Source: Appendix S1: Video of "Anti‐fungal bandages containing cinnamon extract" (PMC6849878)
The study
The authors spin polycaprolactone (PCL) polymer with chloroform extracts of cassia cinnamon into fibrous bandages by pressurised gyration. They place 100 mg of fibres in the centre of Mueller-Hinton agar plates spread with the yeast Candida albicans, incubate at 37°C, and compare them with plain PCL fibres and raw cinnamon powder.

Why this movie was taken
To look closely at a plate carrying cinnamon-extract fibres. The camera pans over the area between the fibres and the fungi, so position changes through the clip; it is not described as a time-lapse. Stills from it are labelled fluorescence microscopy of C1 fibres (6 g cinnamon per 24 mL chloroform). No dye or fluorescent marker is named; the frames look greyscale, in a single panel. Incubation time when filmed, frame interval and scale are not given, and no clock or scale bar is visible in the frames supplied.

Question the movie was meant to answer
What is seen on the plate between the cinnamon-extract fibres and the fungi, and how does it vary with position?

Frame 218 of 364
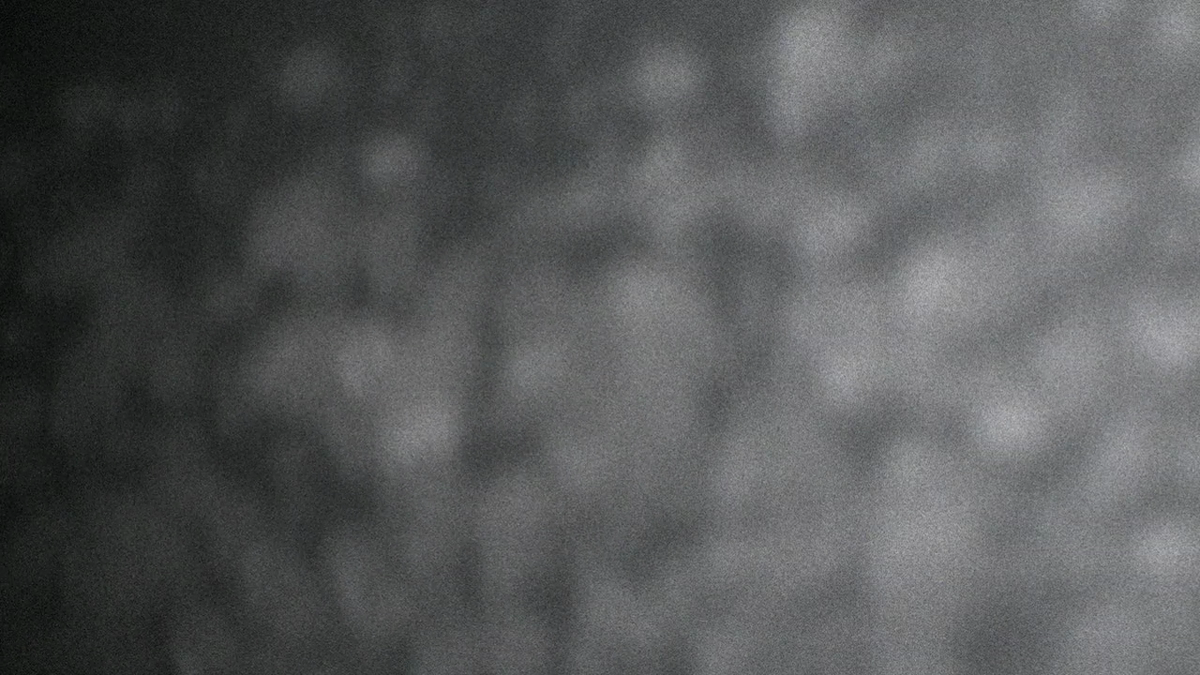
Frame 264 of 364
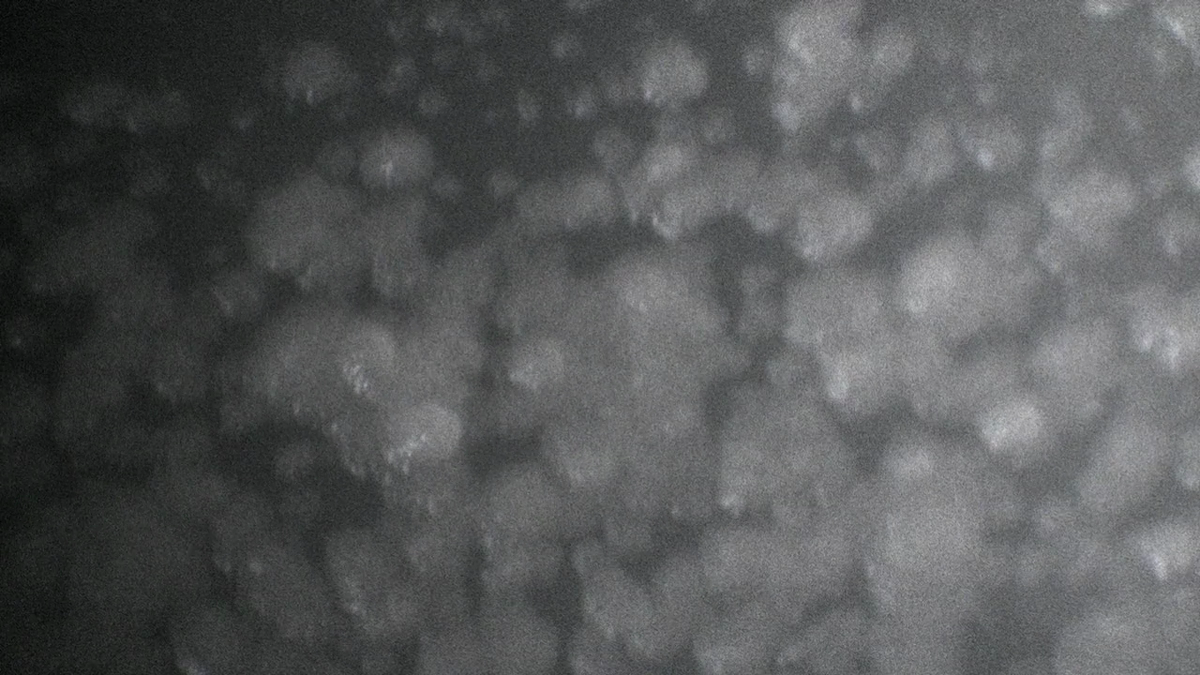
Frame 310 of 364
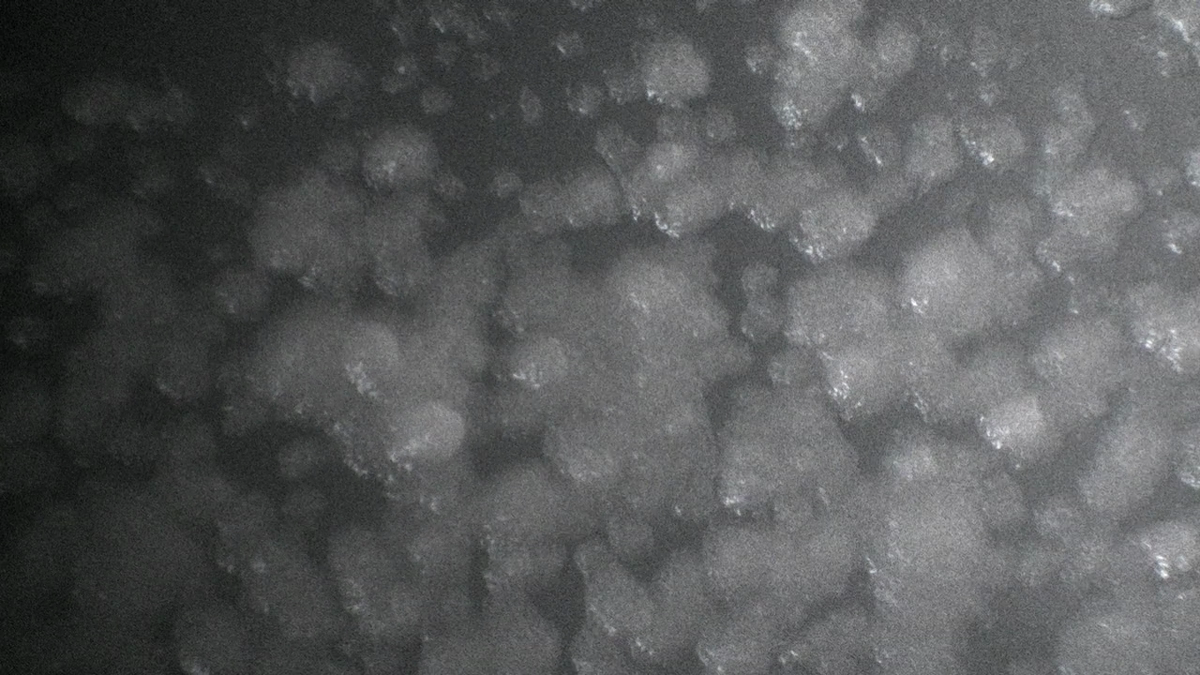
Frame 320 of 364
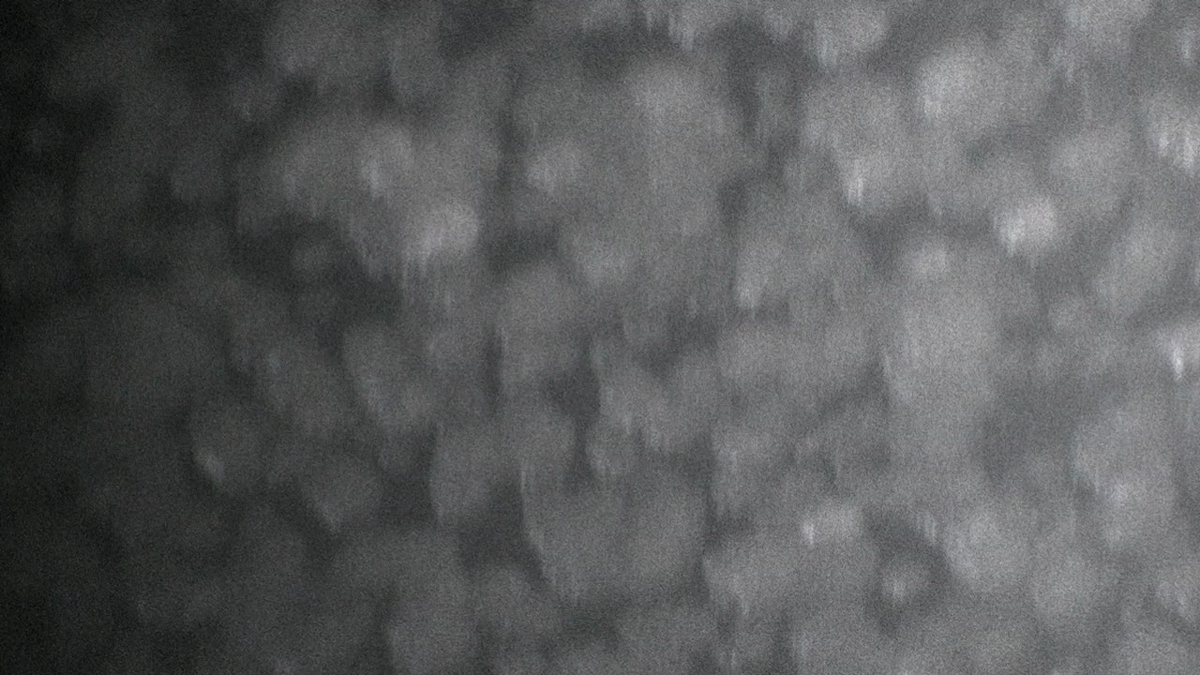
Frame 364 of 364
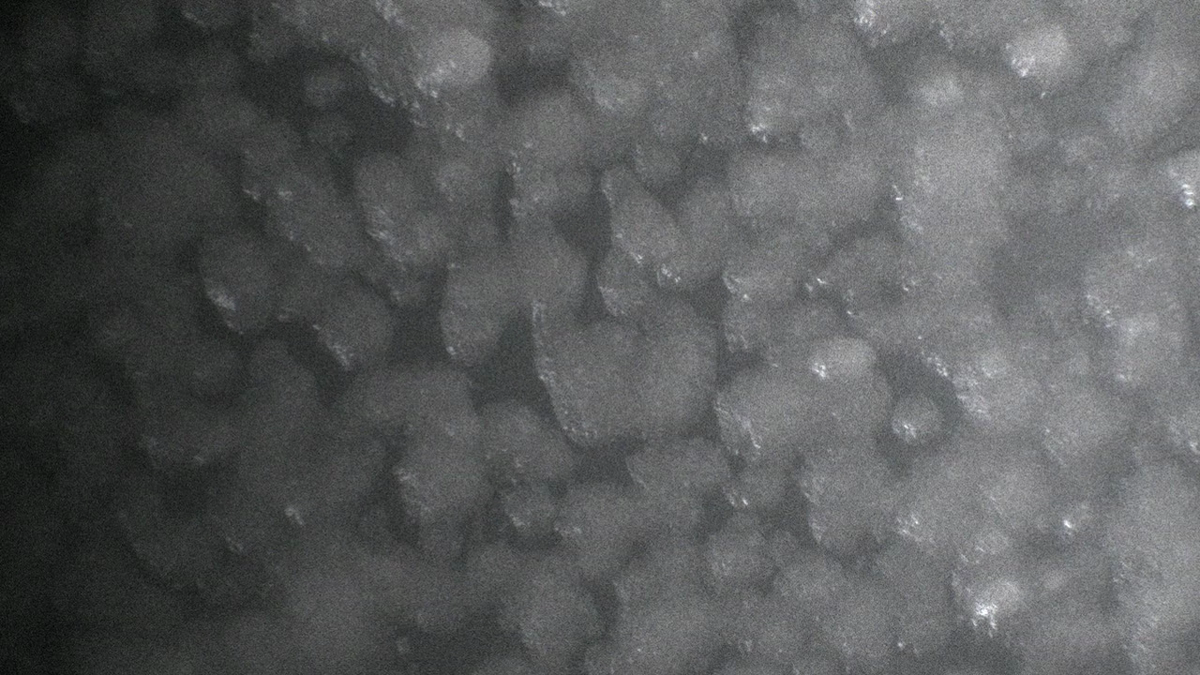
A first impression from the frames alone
Two size classes of growth at the inhibition edge: many tiny lumps among a few large ones. Seen: once focused, the margin has many tiny separate lumps with a few much larger ones at the same distance from the fibres. Frames 332-364, farther out, have mostly large packed lumps and few tiny ones. Established knowledge: sparse colonies usually have more nutrients and tend to grow larger, so small size at low density is unexpected. Inference: residual cinnamon compounds may slow or delay growth, and the mixture at one distance suggests differences between cells in tolerance or lag. Uneven inoculum or settled debris remain alternatives.

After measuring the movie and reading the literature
Smaller yeast lumps nearest the cinnamon fibres
On the one plate filmed, the yeast lumps nearest the cleared zone around cinnamon-extract fibres are mostly small with a few larger ones among them, and become larger and more merged over a short distance outward, but whether cinnamon causes this was not tested.

What cannot be tested comes first. The paper has one movie of one plate, with no plain-PCL growth edge, no replicate, no time-lapse and no viability test. Any cause, cinnamon included, is inference.

The plate carries fibres spun with cinnamon extract, then bare agar, then yeast growth. The first reader saw tiny lumps among a few large ones at the inner edge, mostly large lumps farther out, and suggested two size classes reflecting leftover cinnamon and differences between cells.

A narrow edge effect is really there in this field. After averaging, light correction and joining the two focused views, lumps in the first 130 px are smaller than those at 260-650 px in 6 of 6 columns at three thresholds, 5 of 6 at a fourth and 4 of 6 at a fifth. Median size roughly doubles between the first and second 130 px. Beyond 260 px there is no further rise, and correlations are slightly negative. The blurred stretch before is the same field out of focus, so nothing is seen growing.

Mixed sizes at the edge are also there: 7 of 58 or 7 of 65 lumps exceed 2.5 times the median, more spread than random merging of similar discs produced (0 of 60 runs). Two classes are not shown. One distribution is preferred at 5 of 5 thresholds, but this test would usually miss classes 2-fold apart.

The premise that the edge is sparse does not hold as counted: lump peaks are densest there and only coverage is low. Merging hides founders farther out, so seeding cannot be compared. At two thresholds tiny lumps are as common per open agar farther out as at the edge, and at two others they are not, so crowding may explain part of their loss.

Slower or later growth at the rim of a diffusion zone is the plainest account of the edge effect. Clumps in the inoculum explain the mixture as well as or better than tolerance does.

The paper shows this field in Figure 5A without comment, and its other figures do not resolve colony size. Its 20 micrometre bar fits poorly with the stated inoculum. Uneven microcolonies and delayed colonies under fluconazole are known in C. albicans, and inoculum density alone alters such assays. What is left as new is a description of one zone edge, found in no paper in the few searches made. A plain-PCL edge, time-lapse from seeding, and restreaking would decide.

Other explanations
1. Clumped or uneven inoculum, with merging. For: many large lumps are lobed, and the text says only that cells were 'distributed'. Against: random merging of similar discs fails to give the spread (0 of 60 runs at 0 and at 30% spread), so clumps or local aggregation are needed. About 55% for the mixture, 15% for the edge effect. Test: plate a dispersed inoculum; not possible here.

2. Cell-to-cell tolerance or lag. For: known in C. albicans under fluconazole. Against: no positive evidence here; the two-class test prefers one class but is weak. About 20% for the mixture. Test: time-lapse and restreaking; not possible here.

3. Crowding: tiny lumps farther out are absorbed or hidden. For: similar counts per accessible bare agar at thresholds 1.15 and 1.22. Against: confined to the margin at 1.06 and 1.10. A contributor, about 45%; as sole cause about 15%.

4. Focus or uneven light. Against: present within one focused, light-corrected view and in all 6 columns at three thresholds. Under 5%.

5. Debris or dead inoculum. Not excluded for the smallest specks, under about 15 px. About 10% for most small lumps.

6. Edge of the spread film, unrelated to cinnamon. For: plate pictures show uneven patches and a curved band. About 15%. Test: plain-PCL edge; not filmed.

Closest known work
Nearest: PMC6018213 (passages opened). C. albicans on fluconazole: slow growth inside the inhibition zone, microcolonies of differing size and delayed colony appearance, attributed to non-genetic subpopulations. Same: uneven colony growth under drug on agar. Differs: fluconazole above the MIC, time-lapse, ScanLag, viability tested; here crude cinnamon extract, one still position, no kinetics. What is left as new is only a descriptive case: lump size at the edge of a cinnamon-fibre zone on one plate.

PMC13689009 (passages opened): inoculum density shifts zone radius and in-zone growth, and high density can mimic tolerance. Supports caution.

PMC7502450 (passages opened): cinnamon oils on C. albicans by disc and vapour; zone-edge colonies picked for microscopy. No colony size against distance in the passages read.

PMC8773119 (passages opened): cinnamaldehyde disk zones on Candida, reported as diameters.

PMC9501437 and PMC3306290: seen in search only, not opened.

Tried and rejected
First segmentation crashed after threshold 1.10 and was replaced by a check. Claim of one class rather than two: weakened after the power test. Claim of a gradient across the whole strip: dropped, no rise beyond 260 px. Threshold 1.30 breaks large lumps apart but is still reported. Focus change as the source of small lumps: rejected. Margin size against nearest-neighbour distance is positive (rho 0.35-0.67) but trivial, since big lumps push centroids apart. Tilted-front correction: no tilt fitted better than none. Sizes in micrometres and any time-course claim: rejected.

